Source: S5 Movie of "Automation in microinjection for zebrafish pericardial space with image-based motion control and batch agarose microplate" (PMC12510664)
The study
The authors build a robotic system that finds an injection site in zebrafish larvae with an image-recognition model and drives a glass needle to it. They test it with dyes and human cancer cells.

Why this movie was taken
It records the automated procedure with SW620 human colorectal cancer cells, aimed at the pericardial space. Larvae are wild-type AB, 2 days post-fertilization, PTU-treated against pigment, anaesthetised, and laid on their sides in grooves of an agarose plate holding 12; the plate rotates to bring up each larva. It is a screen recording of the control software: live stereomicroscope colour view at upper left (Main View), company logo at upper right, stage and pump controls below. The red dot appears to be the software's target point (inferred from another figure); the small green text is not explained. The cells carry CM-DiI, but this is not a fluorescence view. Printed elapsed time runs from 00:00:36 to 00:04:01 (h:min:s). No scale bar.

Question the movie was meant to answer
Where does the needle go in each larva, and is material delivered to the intended site?

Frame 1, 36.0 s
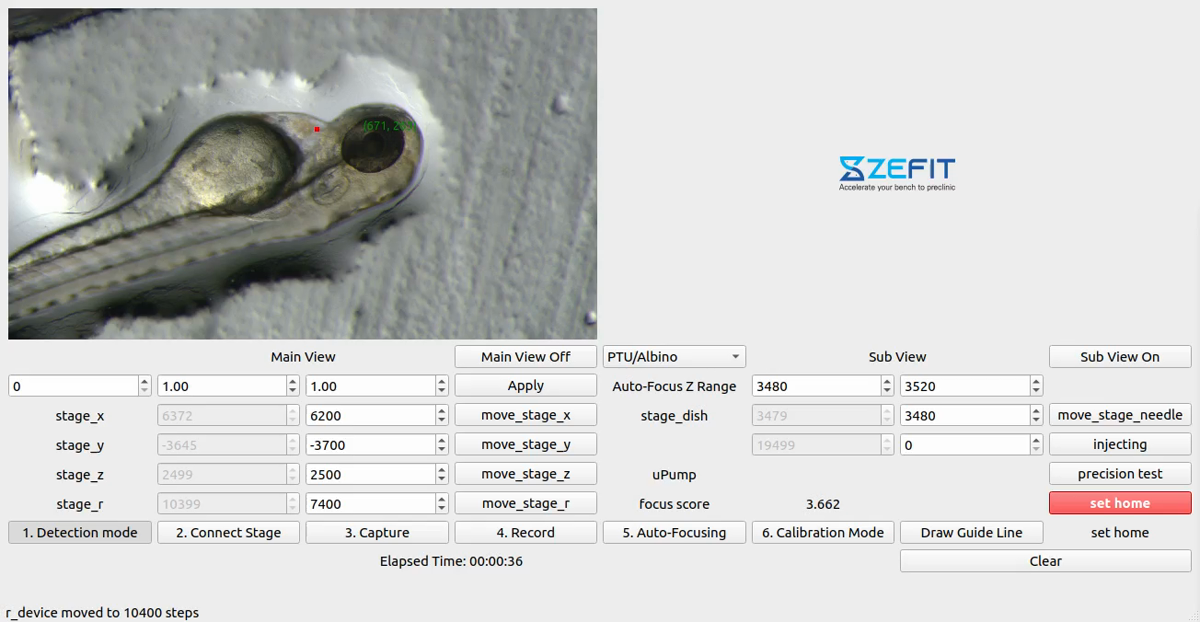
The system is a 2-day-old zebrafish larva about to serve as host for human SW620 colorectal cancer cells. At this age the heart is a beating, looped tube of atrium and ventricle, suspended in a fluid-filled pericardial cavity between the ventral head and the front of the yolk. The cavity's thin wall and free fluid should let a fine needle enter and cells spread around the heart. Adaptive immunity matures only at 2-3 weeks, so T cells should not reject human cells, but macrophages and neutrophils are already present and can clear some lines; SW620 engrafts well from the perivitelline space [PMC7895829]. Accuracy matters because a deep or caudal miss could put cells into the yolk, heart or the broad veins crossing the yolk.

This larva lies on its side in its agarose groove, intact, with no needle in view. It is probably the second on the plate: the rotary stage is one groove past its home setting and the clock already reads 36 s. The eye, otic vesicle, yolk, notochord and trunk muscle are recognisable. PTU keeps the body translucent, though the eye is still dark. The target point falls in the pericardial region between yolk and eye, near its outer wall. A warm tint there is probably blood in the heart, beside a pale, clear gap of fluid: the baseline before injection. One frame cannot show heartbeat.

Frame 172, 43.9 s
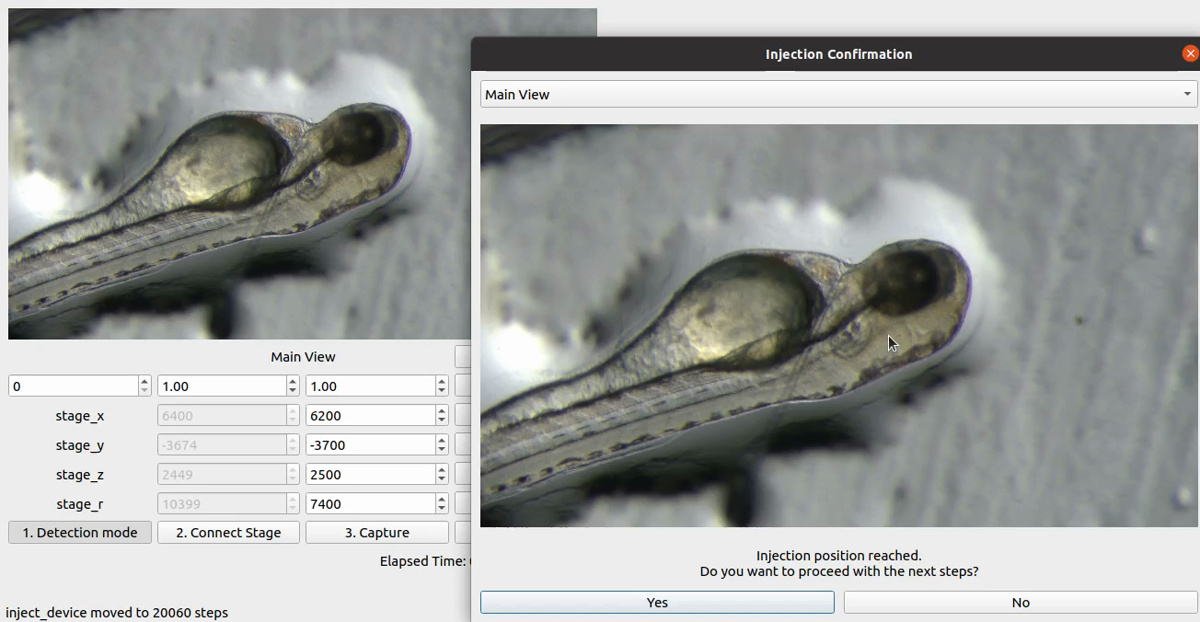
The needle now reaches this larva, and delivery has not clearly begun. Its dark, out-of-focus tip first passes over the dorsal trunk at about 37-38 s. By 41-42 s the injector reads 20120, and a faint pair of straight lines, probably the transparent glass shaft, crosses the trunk just behind the otic vesicle toward the pericardial region. The injector then backs off in small steps to 20060 by 43.4 s, probably an operator's adjustment while the software waits for confirmation. The tip cannot be resolved, so the machine's position does not prove that the wall has been pierced.

The larva does not flinch and its yolk, eye and ventral outline stay intact, as expected under anaesthesia, which suppresses touch-evoked swimming. The pericardial space is still mostly pale, with no obvious leak or dark clump of cells.

A warm tint between yolk and eye is almost absent at 42.7 s and distinct at 43.1 s and 43.8 s. The yolk and eye hold nearly still meanwhile, so this is probably blood moving through a beating heart; the frames are too sparse for a rate.

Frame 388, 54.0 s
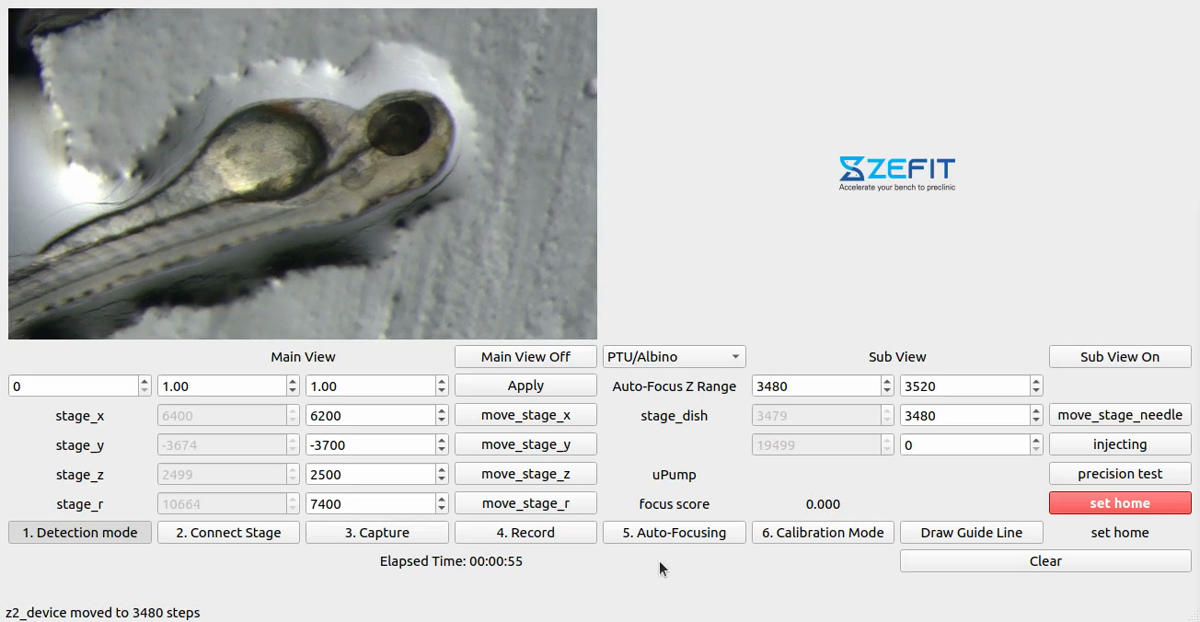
The pericardial cavity of this first filmed larva now probably receives the SW620 suspension. The injector has been still at 20060 since 43.4 s. Grain first shows near the yolk's front, and around 46-47.5 s the pale wedge between yolk and eye becomes evenly tan and finely granular, while yolk and eye barely move. A dense cell suspension scatters light and would look like this without fluorescence. The timing also fits release during the confirmation pause: in the authors' trypan blue run, dye appears in the same wedge while that prompt is open.

The material stays after the injector returns to 19500 at 52.0 s and the shaft disappears, so the glass itself did not produce it. Back at the focus used for detection, at 53.5 s, the clear fluid gap seen at 36.0 s is gone. Heart or wall tissue shifted by the needle could still contribute, and tip and flow are unseen.

The warm tint flickers in mid-cavity until about 46 s, then becomes hard to see there and remains as a small patch at the yolk's front edge. The suspension may hide the beating heart, or the heart may be displaced. The body wall keeps its outline, with no leak, bleeding or struggle.

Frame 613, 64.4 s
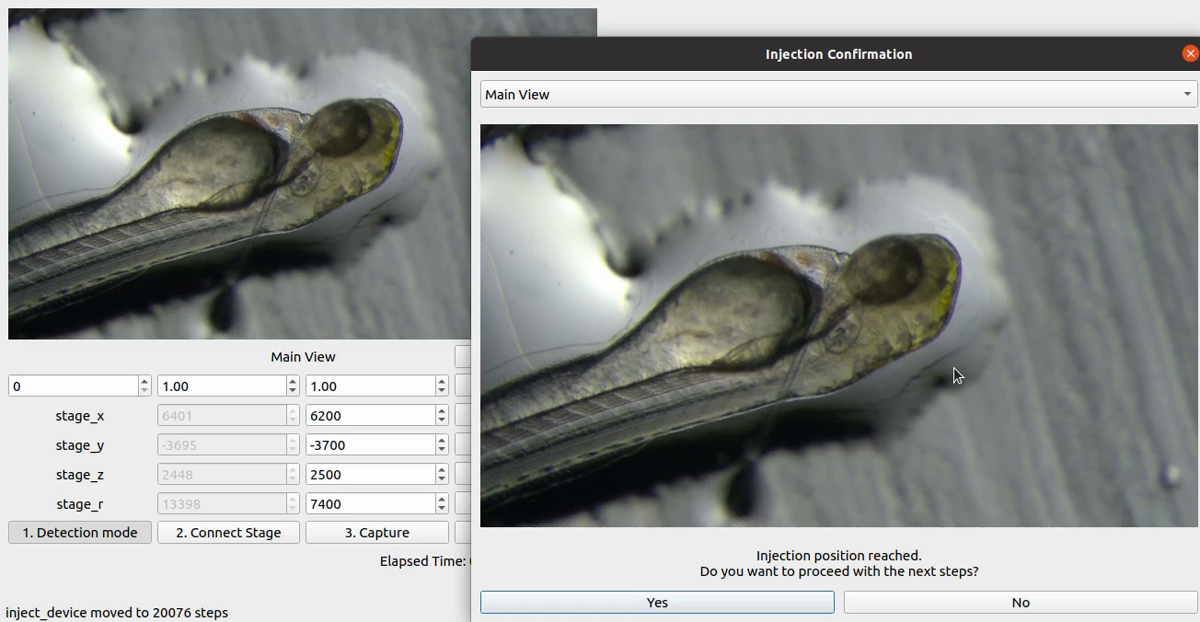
A second larva now takes the host's place. The plate has turned to a new groove, so differences from the last fish are between individuals, not effects of injection. This larva's eye, otic vesicle, yolk and chevron-shaped muscle segments look intact. The target point falls between yolk and eye, where a warm tint in mid-cavity and a reddish patch at the yolk's front edge probably mark blood in and entering the heart. At this age blood returns across the yolk to the atrium, so a small caudal miss could put cells into the venous stream instead of the pericardial fluid.

The needle's dark tip appears over the dorsal trunk at 60.5 s. By 62.0 s the injector reads 20120 and the faint shaft crosses the trunk behind the otic vesicle; it then backs off to 20076 by 63.9 s, since the parked position is a lower count. Small folds in the ventral wall beside the eye suggest that the glass is pressing or pulling on it. The tip is unresolved, so piercing is unproven. The larva does not flinch, the yolk keeps its outline, and no bolus appears. The warm tint in the cavity changes strongly from frame to frame at 63-65 s, compatible with a beating heart.

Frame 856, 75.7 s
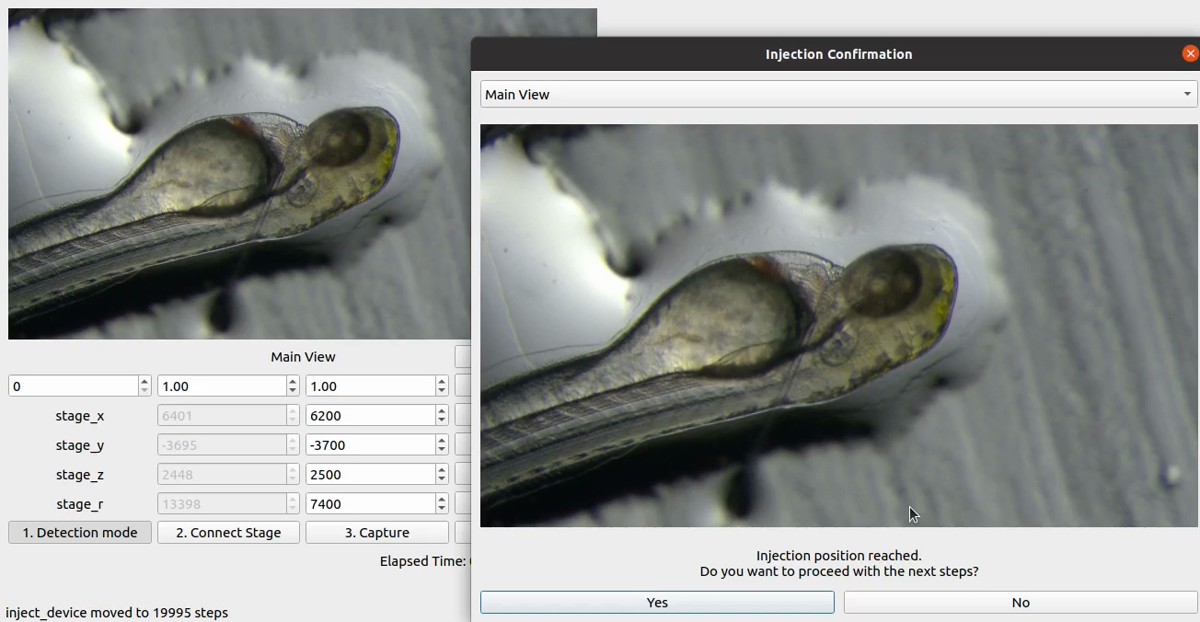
The needle is mechanically engaged with this larva and is being drawn back. While the surrounding agarose stays still, the head and anterior yolk shift gradually toward the dorsal side, pivoting on the trunk. The shift accompanies a run of falling injector counts (20076 to 19995), which lead back toward the parked position, and is largest at the end. A slow, graded displacement does not look like an escape twitch; glass lodged in or rubbing against soft tissue and dragging it backward explains it better. The eye's lens also shows more clearly by 75.7 s, so the larva has probably rolled slightly.

Drag strengthens the case for contact and perhaps for a tip caught inside the body, but surface friction could do the same, and the tip remains unresolved. The folds in the ventral wall beside the eye smooth out by about 74-75 s and the wall looks more domed, as if released from the needle's pull. Injected fluid could add to that, but no distinct cell bolus appears.

The red blood signal still varies between mid-pericardium and the yolk's front edge, probably reflecting continued heart filling and emptying. No bleeding or yolk leakage is visible.

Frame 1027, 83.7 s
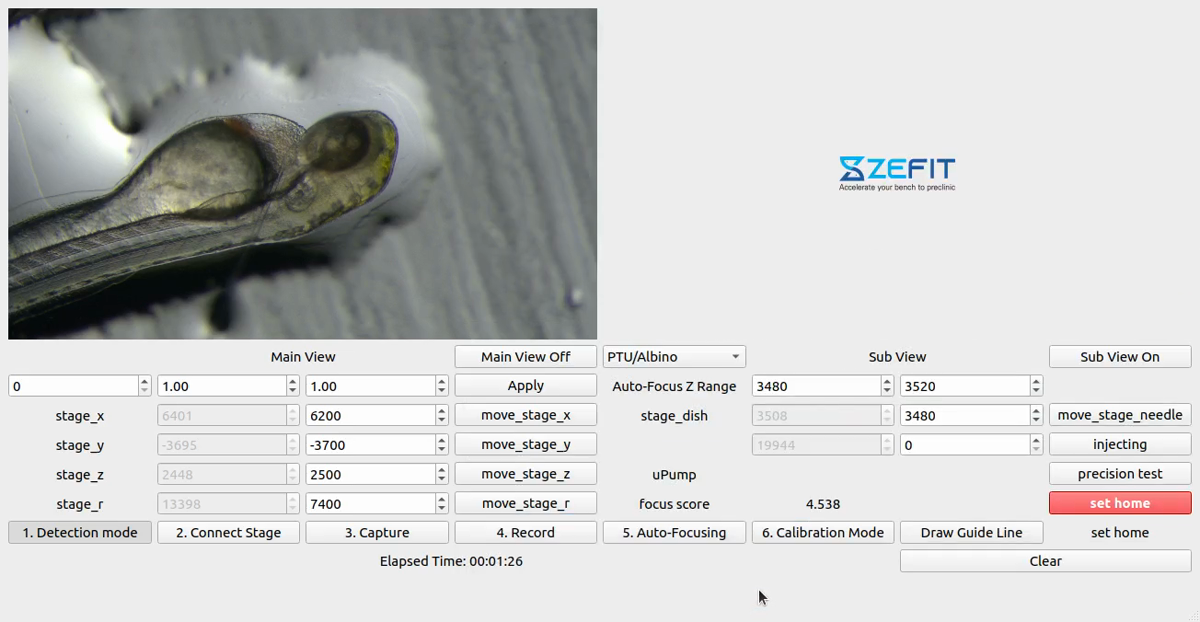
The pericardial cavity of this second larva now probably receives the SW620 suspension. The injector makes three last small withdrawals (19984, 19964, then 19945 by 77.3 s) and stops. Over roughly 78-81 s, with the needle at rest, the space between yolk and eye turns tan and evenly granular and stays so through 83.7 s. The yolk and trunk barely move meanwhile, so tilt explains this less well than it did the earlier doming. A packed cell suspension scatters light and would look grainy even without fluorescence. The tip and flow are still unseen, however, and heart tissue or a slight depth change could contribute.

The grainy material appears confined beneath the ventral wall, with no plume outside and no yolk leakage, which favours the pericardial space over the yolk. The red blood patch persists at the yolk's front edge, so there is no sign of haemorrhage. The tint in mid-cavity still changes, but less than before the needle stopped; the suspension may be veiling the heart. The larva does not flinch. The confirmation window has closed, but the injector, at 19944, has not yet backed off.

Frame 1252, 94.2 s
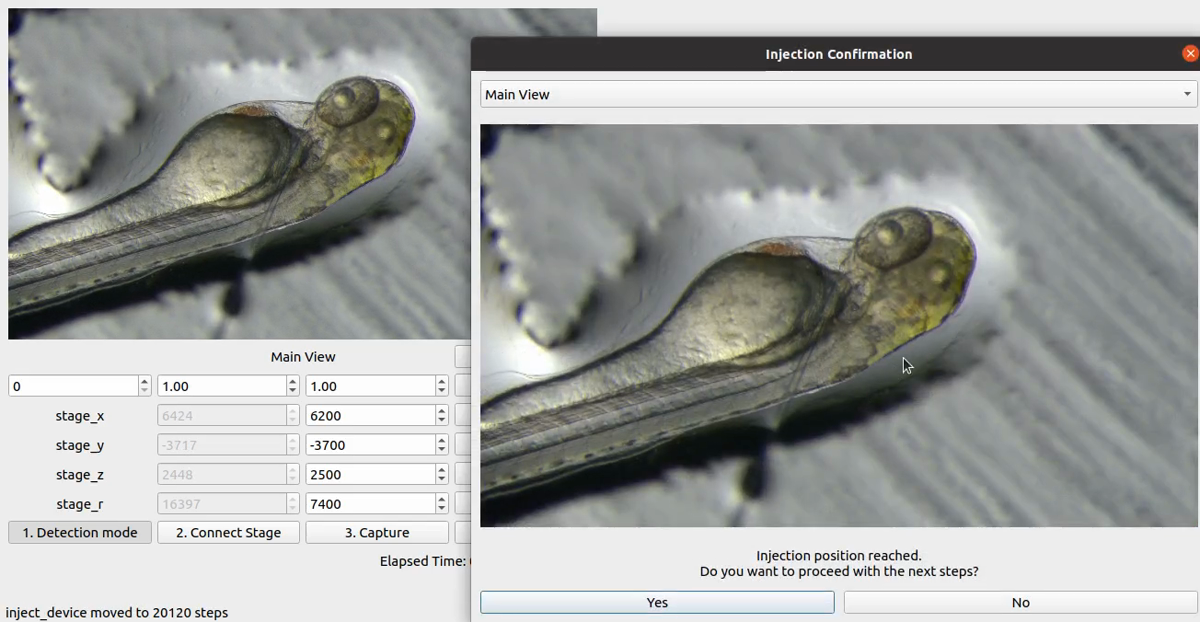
The second larva leaves apparently intact, with its cavity still filled: once the injector backs off (19944 to 19499), tan, granular material remains beneath a domed ventral wall. At the focus used for detection, the clear gap seen there before injection has gone. SW620 cells held in the cavity would explain this, though rolled heart and wall tissue may add to it. There is no visible bleeding or yolk leak. The plate then turns up a third larva, whose target point falls in the pericardial region between yolk and eye.

This third larva probably rolls as the glass makes contact. The needle's dark tip arrives over the dorsal trunk at 92.5 s, and by 93.6 s, with the injector at 20120, the shaft crosses behind the head. Meanwhile the near eye shifts ventrally and what is probably the second eye's lens appears. Refocusing alone would not swing the head like this. The trunk stays straight, which favours passive pushing over an escape twitch. The pericardial space remains clear, with a reddish, probably blood-filled patch at the yolk's front edge and no visible bolus; piercing is unproven.

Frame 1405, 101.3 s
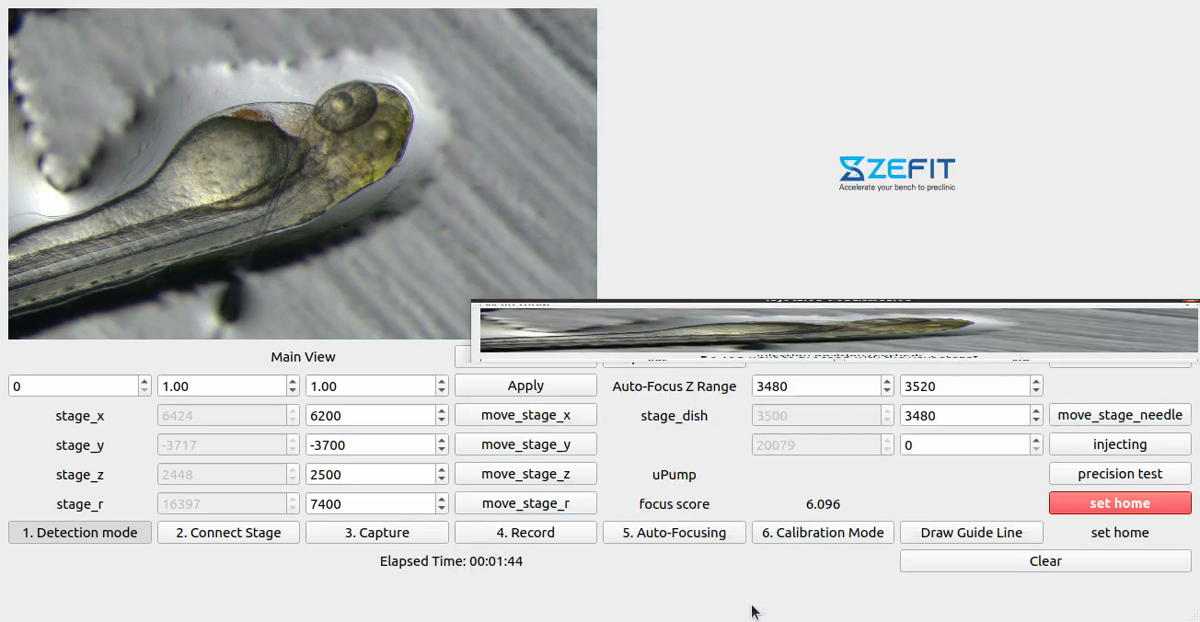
The third larva's pericardial cavity may now be receiving cells, though less clearly than the second's. The injector drops from 20120 to 20079 by 95.3 s and stays there, which fits a short pull-back after reaching target depth. The head and front of the yolk settle slightly toward the dorsal side, again as if the glass were gripping or rubbing the tissue.

After this step, the clear space between yolk and eye becomes tanner and grainier, most obviously near the head from about 97.7 to 100.1 s. This resembles the second larva's sequence and is compatible with SW620 suspension entering the cavity. A filling heart, or tissue brought into view by the small shift, could also explain it, and neither tip nor flow is resolved.

The red, probably blood-filled patch remains at the yolk's front edge, with no visible bleeding or yolk leak, and the larva does not flinch. The shaft still crosses the trunk at 101.3 s, so withdrawal is yet to come.

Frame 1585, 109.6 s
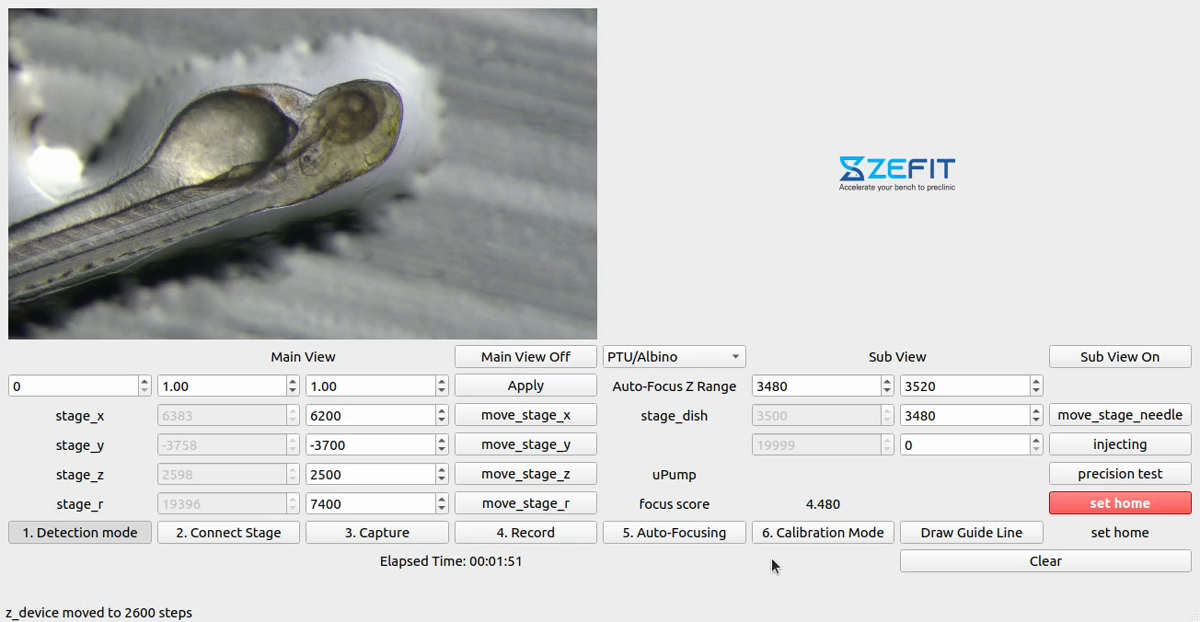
The third larva is released without obvious injury: once the injector returns to 19500 at about 102 s the shaft is gone, and the yolk, ventral wall and reddish blood patch remain, with no visible bleeding or leak. Grainy tissue between yolk and eye also persists, so the glass itself was not producing it. A warm tint, probably blood in the heart, shows clearly in mid-cavity at 102.9-103.7 s. The heart is thus less veiled here than in the first two fish, and any SW620 deposit is probably smaller or lies elsewhere. The head stays rolled after withdrawal, which suggests the needle left this limp, anaesthetised fish in a new resting position.

The plate then brings in a fourth larva, with eye, otic vesicle and trunk muscle intact. Its target point lies in the pericardial region, close to the outer wall and eye. Before contact this region already looks tan-pink and somewhat mottled, so graininess alone is weak evidence of delivery; loss of the clear gap and change within one fish say more. The red tint toward the yolk's front edge is probably blood at the heart's inflow. The needle's dark tip passes over the dorsal trunk at 108.9 s, but by 109.6 s, at 19999, no shaft crosses the body and no bolus is visible.

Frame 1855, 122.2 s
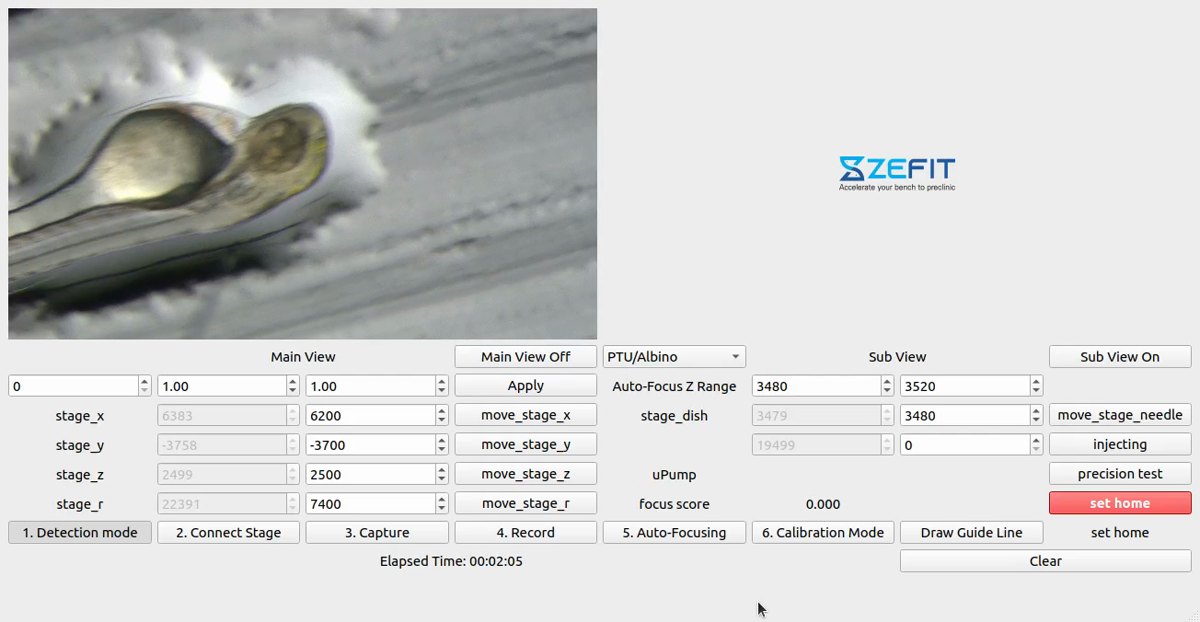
The fourth larva's pericardial cavity probably receives SW620 cells here, on firmer grounds than in the third. The injector strokes to 20140, returns to 20120 and leaves the shaft crossing the trunk behind the otic vesicle. The head rolls so that both eyes partly overlap and the ventral wall is drawn into a smoother dome, again fitting a limp body pushed by glass. A clear strip still lies beneath that wall at 111.7 s. As the injector stops at 20067 (113.3 s) and over the next two seconds, tan, evenly grainy material fills the space, and by 115.9-118.0 s it extends from the eye to the yolk's front. Incoming cells would explain this, though heart tissue brought into view by the roll could contribute; no tip or flow is resolved.

The shaft is gone by about 119 s, and the filled, domed cavity remains. At the detection focus (120.4 s) it is fuller than before contact, so the change outlasts the needle. The red patch stays at the yolk's front edge and changes in extent, consistent with continued cardiac filling, without visible bleeding or yolk leak. The plate then brings in a fifth larva, too defocused to assess its pericardium.

